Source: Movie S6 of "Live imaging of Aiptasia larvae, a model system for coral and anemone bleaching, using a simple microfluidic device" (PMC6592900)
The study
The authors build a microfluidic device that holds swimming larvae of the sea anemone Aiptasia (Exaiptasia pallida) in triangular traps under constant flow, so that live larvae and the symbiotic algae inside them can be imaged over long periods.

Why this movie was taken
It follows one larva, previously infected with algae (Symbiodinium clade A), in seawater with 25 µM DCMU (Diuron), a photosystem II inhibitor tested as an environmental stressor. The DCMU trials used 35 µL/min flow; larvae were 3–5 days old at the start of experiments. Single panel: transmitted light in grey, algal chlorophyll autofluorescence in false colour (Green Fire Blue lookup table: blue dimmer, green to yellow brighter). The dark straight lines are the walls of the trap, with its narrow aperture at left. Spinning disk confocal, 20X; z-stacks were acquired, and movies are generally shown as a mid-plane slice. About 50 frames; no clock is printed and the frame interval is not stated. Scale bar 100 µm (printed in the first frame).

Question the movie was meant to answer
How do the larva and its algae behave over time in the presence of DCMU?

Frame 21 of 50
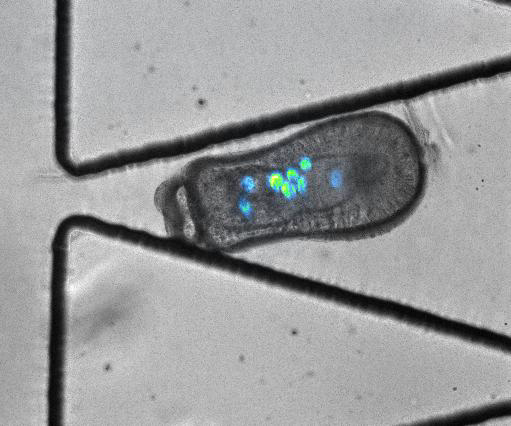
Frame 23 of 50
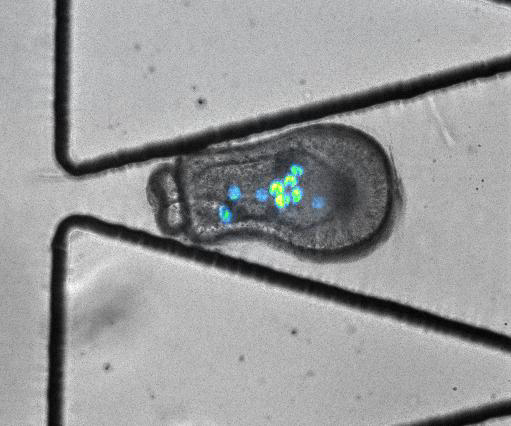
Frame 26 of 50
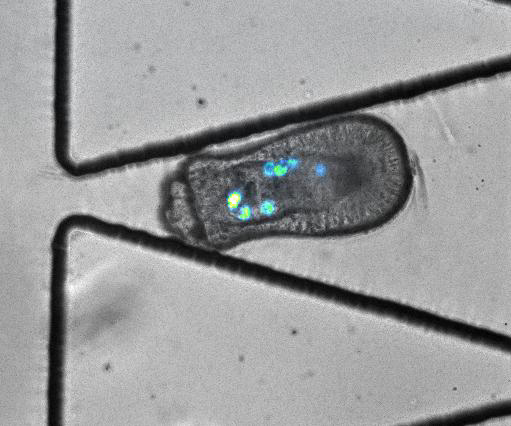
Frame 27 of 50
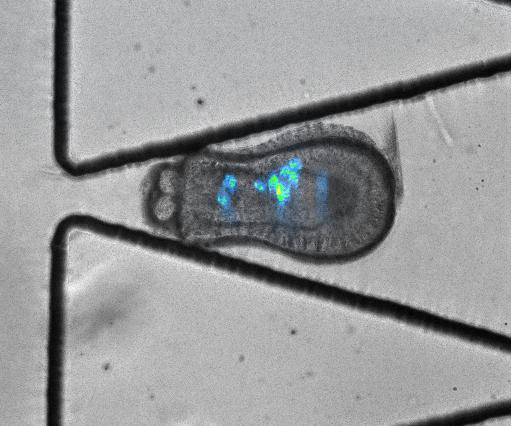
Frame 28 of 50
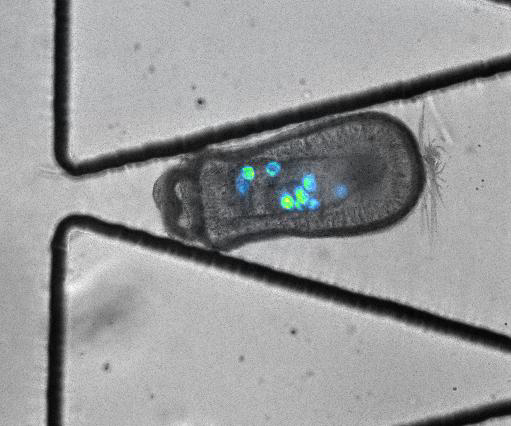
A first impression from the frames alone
Retained algae keep fixed neighbours in two sets through rolling and strong contraction. Seen: a mouthward trio and a midbody group of five or six recur with nearly the same geometry on either side of the body and in exchanged focus (for example frames 24 and 26, 31 and 34, 41 and 44). Contractions at frames 22, 30 and 37 do not disperse them. Inference: they are held to opposite sides of the gut lining, probably in endodermal cells. The tight sets may also share an origin, such as joint uptake or algal division within a host cell, but no division is seen.

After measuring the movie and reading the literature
Algae left after expulsion hold their arrangement
In one sea-anemone larva that spat out part of its algae, the nine remaining algae kept roughly the same three-dimensional arrangement for about two and a half hours and turned with the larva as it rolled, which fits algae fixed to its gut wall, although no wall marker was imaged.

A trapped Aiptasia larva in DCMU expels a batch of algae at 95 min. The first reader saw that the algae left behind keep the same neighbours in two sets. In this one larva that holds, with some looseness.

The best frames show nine algae: three near the mouth, five at midbody, one further back. I gave each a fixed place in three dimensions and let the larva roll, shift, tilt and stretch. This matches 219 of 244 possible detections, about 1.8 µm rms. Half the frames predict the other half (112/123, 108/121). The fit is flexible, so even scrambled positions reach about 69%; reflecting only the trio gives about 78%. Rolls fitted separately to the two sets agree in 24 of 26 frames. Brightness, left out of the fit, follows modelled depth in most algae but not in C.

The opposite placement needs care, because I started the model that way. Restarts from other geometries matched only 171-193 of 244; opposite starts reached 221. Opposite is thus the best of the starts tried.

Evidence against strict rigidity: five of 32 frames match under three quarters; contraction frames 22 and 37 match 6/8 and 5/7; the rolls disagree in frames 22 and 42; and alga D shifts by up to 6 µm relative to the trio between early and late fits. 'Nearly fixed' is the fair wording.

Why they stay is inferred. The likely reason is that they sit in the gut lining, as published for Aiptasia larvae and labelled in Fig. S4. No membrane was marked, and one alga lies near the axis, so a surface coat or a luminal plug remains possible. Common origin of each set is untested; spacing of 11-17 µm gives it little support.

One seawater larva (S4; 1 of 3 movies opened) shows a recurring motif: correlation 0.72-0.87, against at most 0.73 for flipped templates. The ranges touch, so this is moderate support that DCMU is not required.

The paper says algae 'freely move within the gastroderm, driven mostly by larval spin', and neither Fig. 6 nor Fig. S9 follows positions. What is left as new is a measurement: here, after expulsion, most algal motion is body roll. That is expected biology. Whether the retained algae were already fixed before expulsion is open: the test was positive in four of nine frames and negative in five.

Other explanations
1. Algae on the gut-lining surface, not internalised: about 7%. Same predictions; not excluded (included in 'fixed to the gut wall').
2. A coherent luminal mucus plug turning with the larva: about 12%. For: I near the axis, no wall marker. Against: eight algae off-axis and on opposite sides, and an expulsion that cleared other algae left these.
3. Slow drift of some algae within the wall, so only approximately fixed: about 35%, compatible with the main explanation. For: D shift 6 µm between early and late fits. Against: body shape change could do the same.
4. Matching bias: a flexible model alone reaches 68-70% on permuted data, versus about 90% held out, so under 2% as full explanation, but it inflates the absolute match rate.
5. Repeated or spliced frames: unlikely; consecutive frames always differ by 8.7 grey levels or more.
6. DCMU-specific immobilisation: not supported by S4 (1 larva); not properly tested, as no seawater movie has fluorescence over hours.

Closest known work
Nearest: PMC6592900 (opened, the source). Same: algae in the gastroderm, motion mostly from larval spin. Differs: calls it free movement and tests no arrangement.
PMC4726165 (opened): Aiptasia larvae take algae into endodermal cells, aboral and later oral. Same location; no live tracking or retention after expulsion.
PMC7064764 (opened, passages): symbiont clusters in adult Aiptasia tentacle gastrodermis; tissue snapshots.
PMC4262390 (opened, passages): heat-driven expulsion in corals; about expelled cells.
PMC7316744 (abstract only, not opened): long-term light-sheet imaging of a coral.
Left as new: a measured, near-rigid arrangement of nine retained algae in one larva over about 2.5 h after expulsion. Ten searches at most were allowed and not all were used, so absence from print is not claimed.

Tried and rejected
Whole-frame reflection as a control: equivalent to a half turn, uninformative. Neutral restart: a flat start fell to 171/244 and same-side to 177/244, so the solution depends on a sensible start. Random-sign start 0 is a near mirror of the original start, not independent evidence. First S4 template included the trap wall (0.96-0.97, and 0.90-0.91 even flipped), replaced in a check. First fitting script failed on array shape. Pre-expulsion fits mostly negative. S3 could not be scored.

